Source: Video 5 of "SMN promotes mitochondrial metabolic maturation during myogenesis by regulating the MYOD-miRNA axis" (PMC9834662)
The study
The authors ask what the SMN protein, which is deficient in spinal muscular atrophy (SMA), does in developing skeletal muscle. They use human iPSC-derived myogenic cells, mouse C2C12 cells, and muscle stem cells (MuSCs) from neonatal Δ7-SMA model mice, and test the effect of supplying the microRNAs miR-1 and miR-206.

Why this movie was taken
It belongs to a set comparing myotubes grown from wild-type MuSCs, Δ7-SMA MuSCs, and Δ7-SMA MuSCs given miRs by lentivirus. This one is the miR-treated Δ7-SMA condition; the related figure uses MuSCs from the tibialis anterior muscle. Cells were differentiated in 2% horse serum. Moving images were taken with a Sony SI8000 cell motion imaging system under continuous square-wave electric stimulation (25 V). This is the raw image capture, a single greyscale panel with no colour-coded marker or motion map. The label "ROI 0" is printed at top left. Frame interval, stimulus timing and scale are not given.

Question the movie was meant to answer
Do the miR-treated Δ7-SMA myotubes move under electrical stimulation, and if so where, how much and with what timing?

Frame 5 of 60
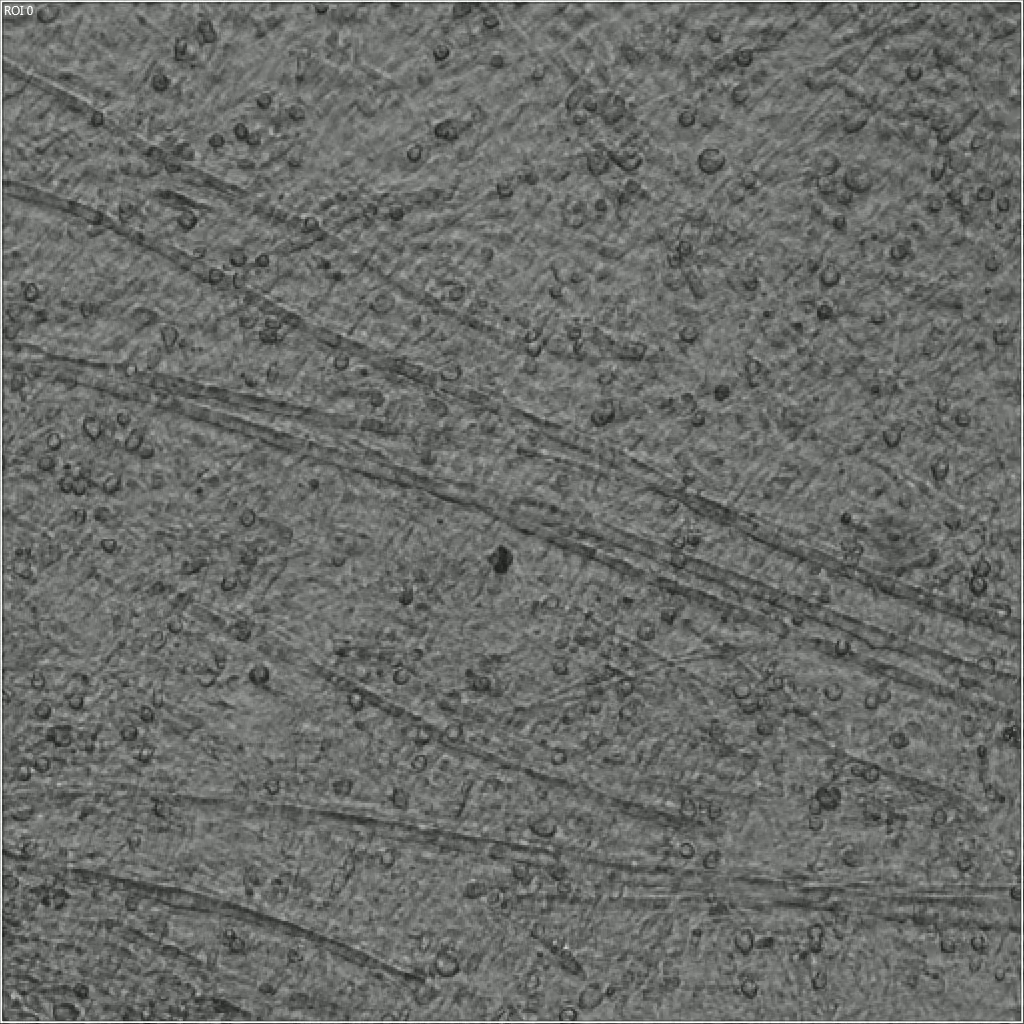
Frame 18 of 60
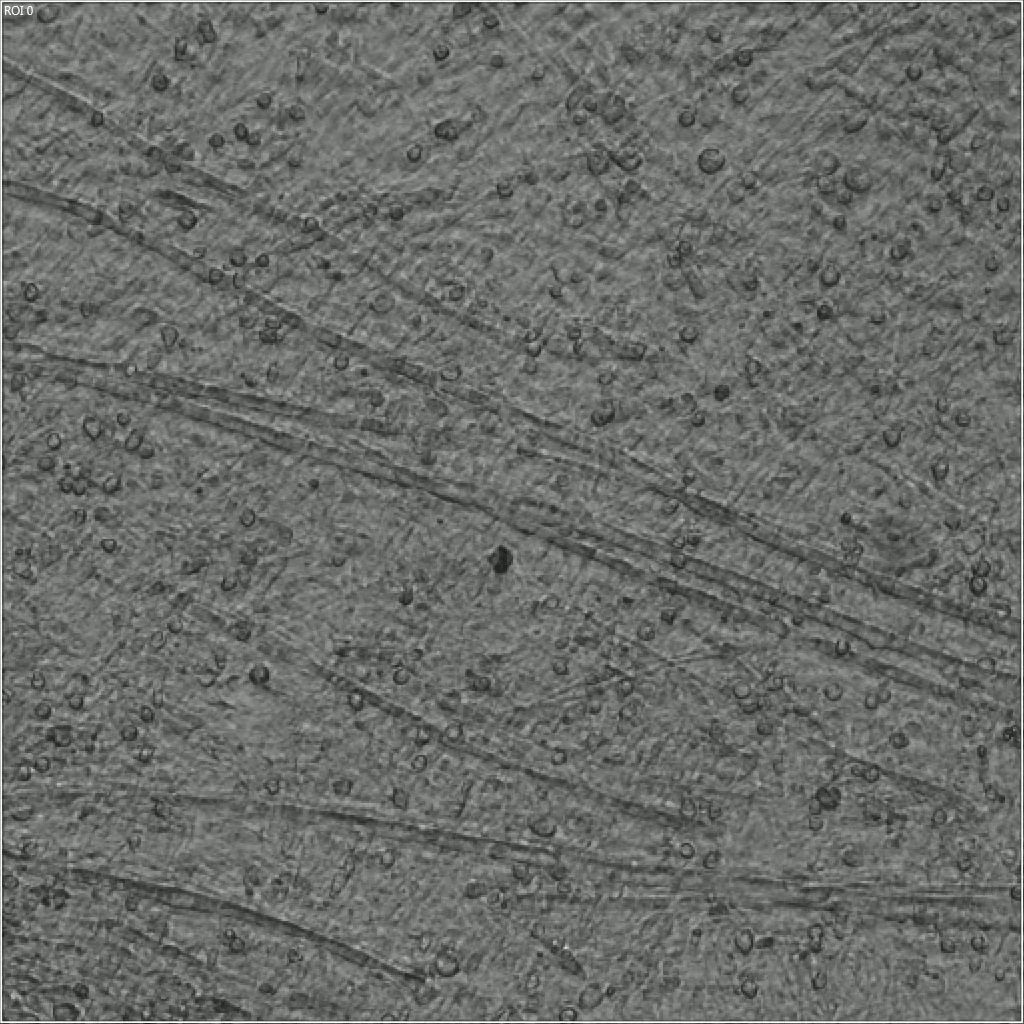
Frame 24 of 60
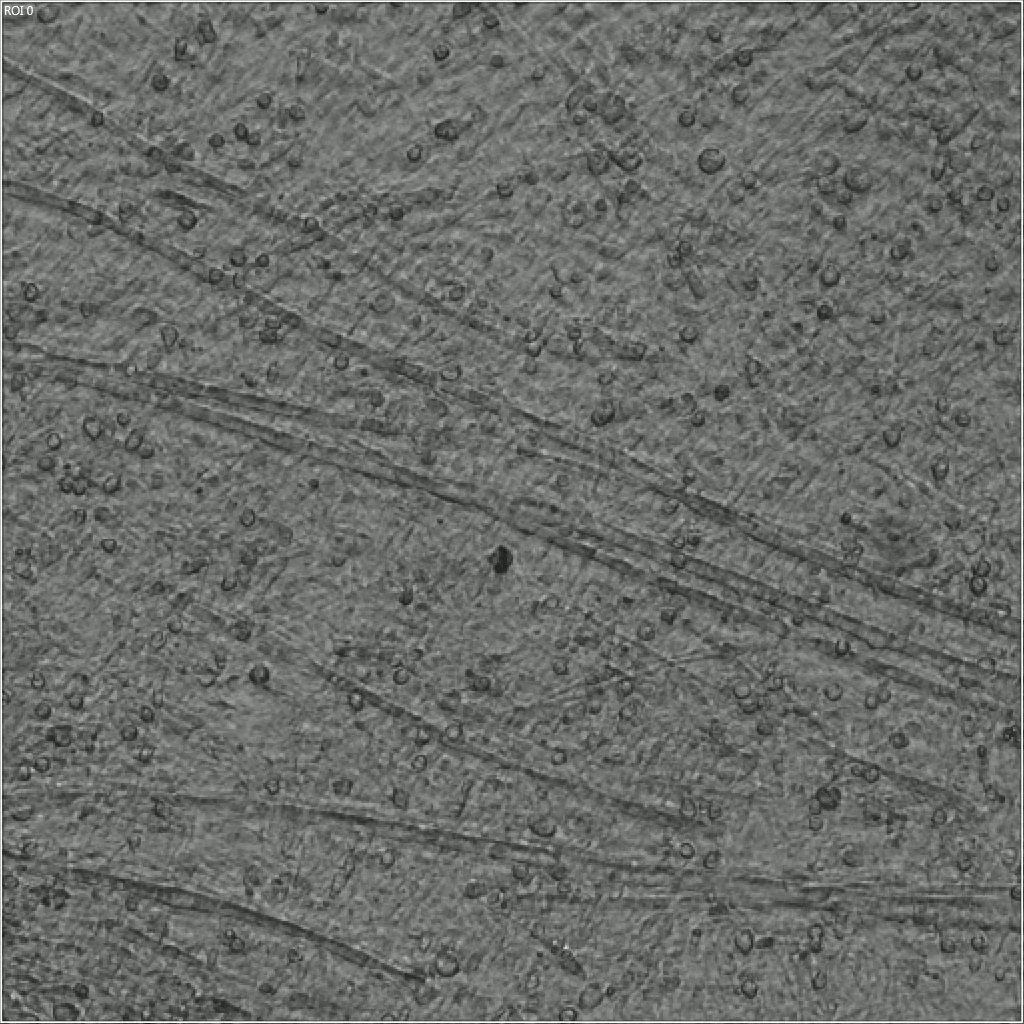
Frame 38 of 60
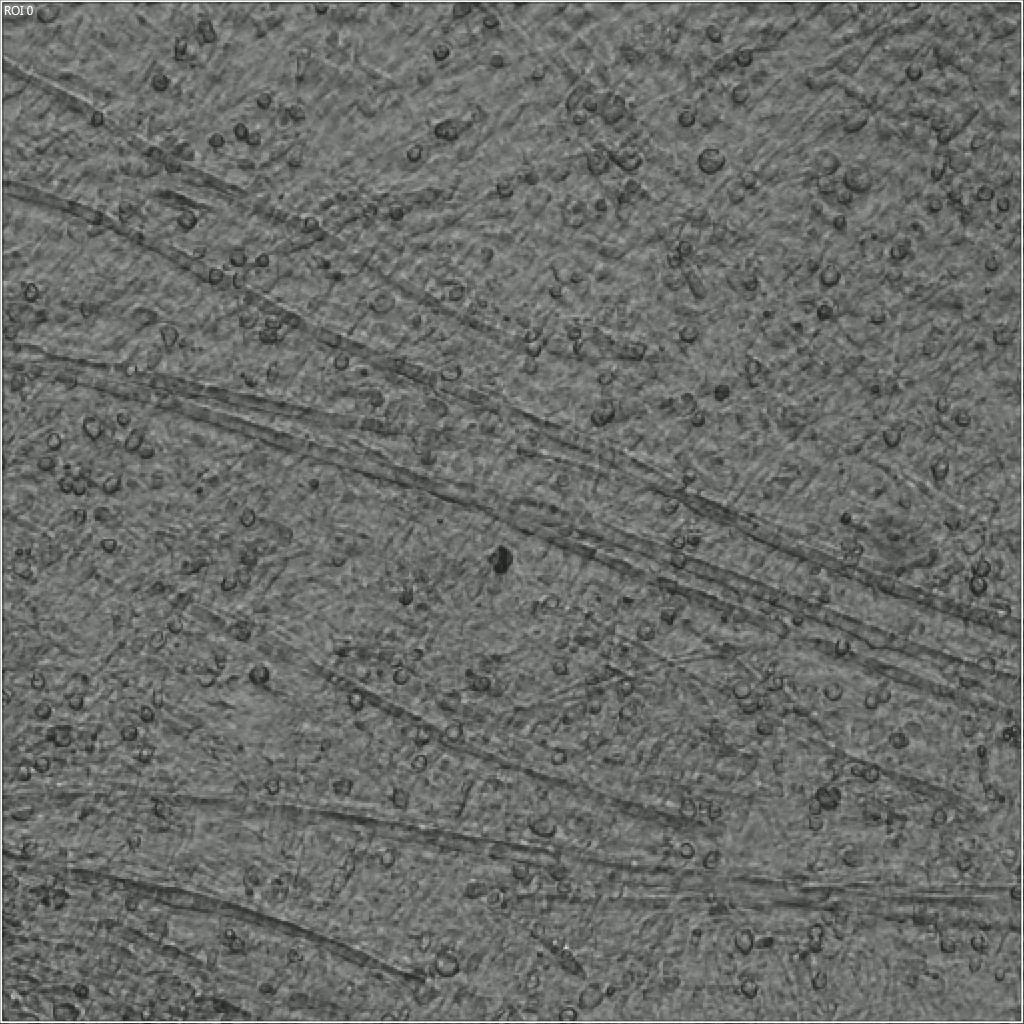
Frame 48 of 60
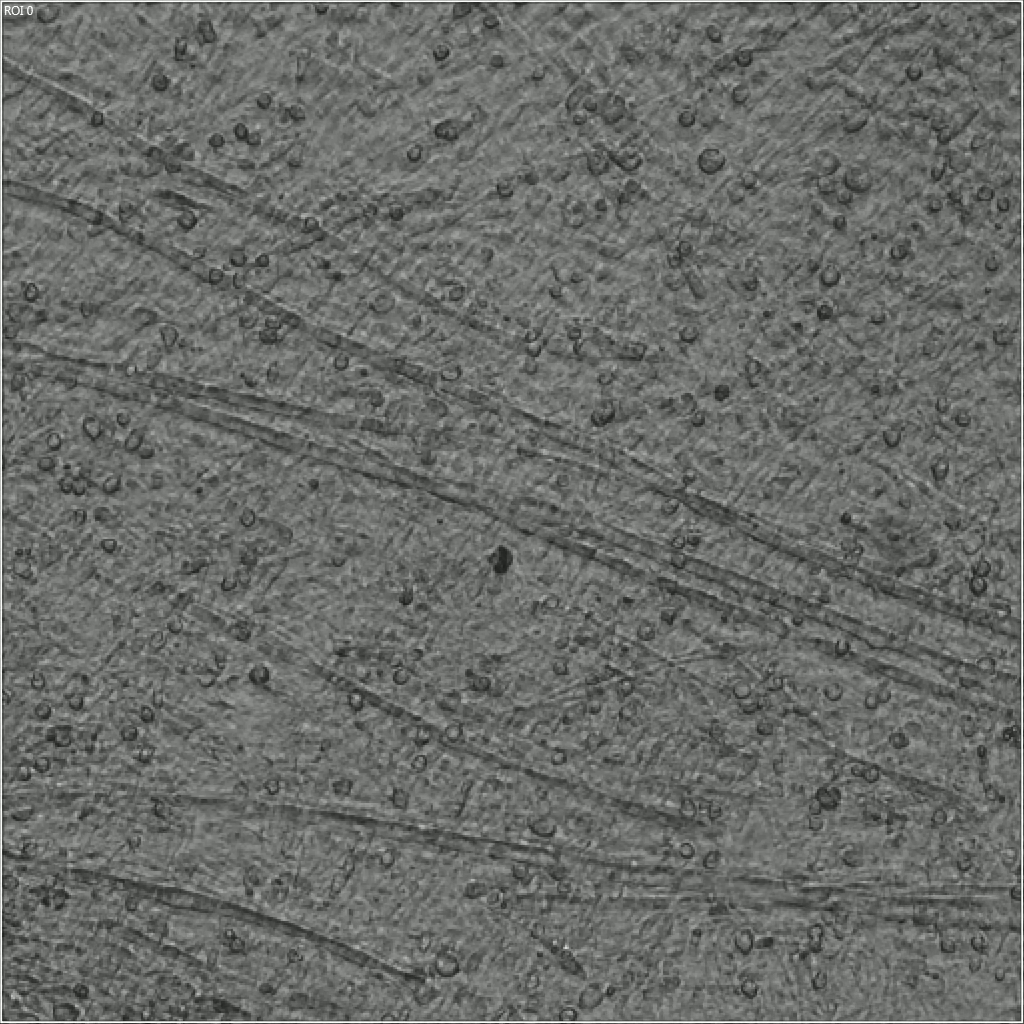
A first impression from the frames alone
Two-phase cycle: lower-edge tubes move about four to five frames before the main pull, every cycle. Earlier full-resolution tracking shows the lower-edge tubes shifting at about frames 25, 41 and 57, exactly 16 apart, while the bundle and long tubes follow at about frames 29-30 and 46-47. The bundle's far end already moves slightly the opposite way during the lead, so tension may reach the bundle before its own contraction. A quarter-cycle lag is long for tubes excited by one shared pulse. Possible causes, all inference: a contracting tube outside the view pulling through the layer; different excitation delays; or some tubes firing at the onset of the square wave and others at its end (make versus break excitation), depending on orientation and membrane state. If the last holds, motion maps would mix two responses and the timing spread would not measure maturity.

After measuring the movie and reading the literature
One corner's muscle sheet moves first each cycle
In one electrically paced muscle culture, the lower-left part of the cell sheet shifts about a quarter-cycle before the long muscle tubes pull, possibly because a muscle tube at or outside the picture edge contracts at a different moment and drags the sheet.

What cannot be tested comes first. There is no stimulus trace, frame rate or calcium signal, so the cause of the offset stays open, and a lead of about 4.6 frames cannot be told from a lag of 12.

What is seen: in Video 5 the field repeats every 16.5 frames. The lower-left region shifts at frames 7, 25, 41 and 58; the long tubes follow at 12, 29 and 46. All three main pulls in the movie follow a lead, by 3.7-5.0 frames depending on the region used. Movements are small, 0.2-0.7 pixel, and the compressed file refreshes in steps, so single onsets are uncertain by about a frame. Three of four leads lie off that refresh grid. The authors' own motion map of the same field shows the lower-left pattern alone at frames 25 and 58; the other two leads are not clear there.

The first reader's description needs narrowing. The lead is a downward shift of the left strip, including layer with no long tube, and is gone by mid-field. That fits a contractor at or outside the border dragging the sheet, the reader's first option, which I put at about 50%. Against it, the layer moves 0.23, 0.17, 0.06 and 0.00 px while the lower-left tubes move 0.06, 0.30, 0.32 and 0.27 px; steady drag should give a steady ratio. Compression may explain this, but visible tubes contracting on their own timing remain possible (about 25%). The claimed early movement of the bundle's far end varies between cycles and once precedes the lead, so transmitted tension is weakly supported.

The split is clear in one of five raw movies. Timing SD is 1.82 frames here, 0.40 in wild-type Video 1 and 0.64 in miR-treated Video 11; Video 9 has a weak spread (1.11) and Video 3 too few moving blocks to judge (0.78, 11 blocks). It is not a general property of miR-treated cells, and one field cannot speak to maturity or treatment. Make-versus-break or polarity effects fit but are untested.

Fig 7L displays both patterns in the miR row; the paper summarises contraction as maximal velocity and, in the passages read, gives no lag. The nearest paper opened, on paced C2C12 cells, reports synchrony with the pulses. What is left as new is a single-field timing offset whose likely mechanics are ordinary. The modest lesson is that maximal velocity in this field may include passive drag.

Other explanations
1. Lower-left tubes in view contract actively, with a different excitation delay or maturity. For: 0.27-0.32 px in leads 2-4, larger than the layer there; early phase group confined to rows 11-15. Against: tube-free layer moves in three of four leads. About 0.25.
2. Make versus break, or opposite-polarity, excitation as the reason for the offset (compatible with the best explanation or rival 1). For: fixed quarter-cycle offset; square-wave NEPA21 stimulus. Against: pulse width, polarity and frequency were not found in the passages read; V1 and V11 show one phase. About 0.15 as the cause of the offset; untested.
3. Codec timing artefact. For: refresh steps early in the file, the frame-25 lead lies on that grid, and 2 of 4 leads are not clear in Video 6. Against: four leads, three off the grid, Video 6 shows 25 and 58. About 0.05 for the whole effect.
4. Tension from the lead reaching the bundle's far end. For: right ends move up as left ends move down in most leads. Against: almost no lead displacement in mid-field, and variable timing and size. About 0.05.
5. Temporal aliasing of a faster beat in a decimated export. Frame rate not given; late beats in Fig 7M are roughly 0.28 s apart by eye. It could change the real lag and its order, not the existence of two phases. Not excluded.

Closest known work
PMC3534077 (opened; nearest): C2C12 myotubes under 50 V, 1 Hz, 3 ms pulses contract in synchrony with the pulses, and calcium rises in synchrony. Same: paced myotubes with motion tracking. Differs: no phase groups or layer drag in the passages read.
PMC8534131 (opened): iPSC myotubes, displacement and percentage contracting at 15 frames/s. No relative timing between tubes in the passages read.
PMC9834662 (source, opened): shows both patterns in Fig 7L without timing analysis.
PMC4924097, PMC6389954: search openings only, not opened.
Eight searches found no paper describing this offset; they match titles and abstracts only. What is left as new: one field with a repeatable quarter-cycle offset between a lower-left region and the long tubes. That tubes pull their neighbours and that excitation can occur at pulse end is established knowledge (from memory, not tested here).

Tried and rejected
Frame differences: dominated by codec refresh, not used for timing. Harmonic fits: lags near 4 frames, consistent with half-rise, but R2 only 0.49-0.72 for the moving groups. Video 6 as a frame-by-frame truth: rejected; frames 25 and 58 match the lead (best V5 match frame 26, r 0.80 and 0.77), but the leads at 7 and 41 are weak or masked and strong frames 53 and 56 have no clear same-frame counterpart. A shared tension wave: the middle of the field does not carry it. Frames to seconds: rejected; no frame rate, and Fig 7L labels do not map uniformly onto Video 6 frames. Genotype or treatment effects: not tested, one field each. Pulse-width, polarity, calcium and layer-cutting tests cannot be run on these data.

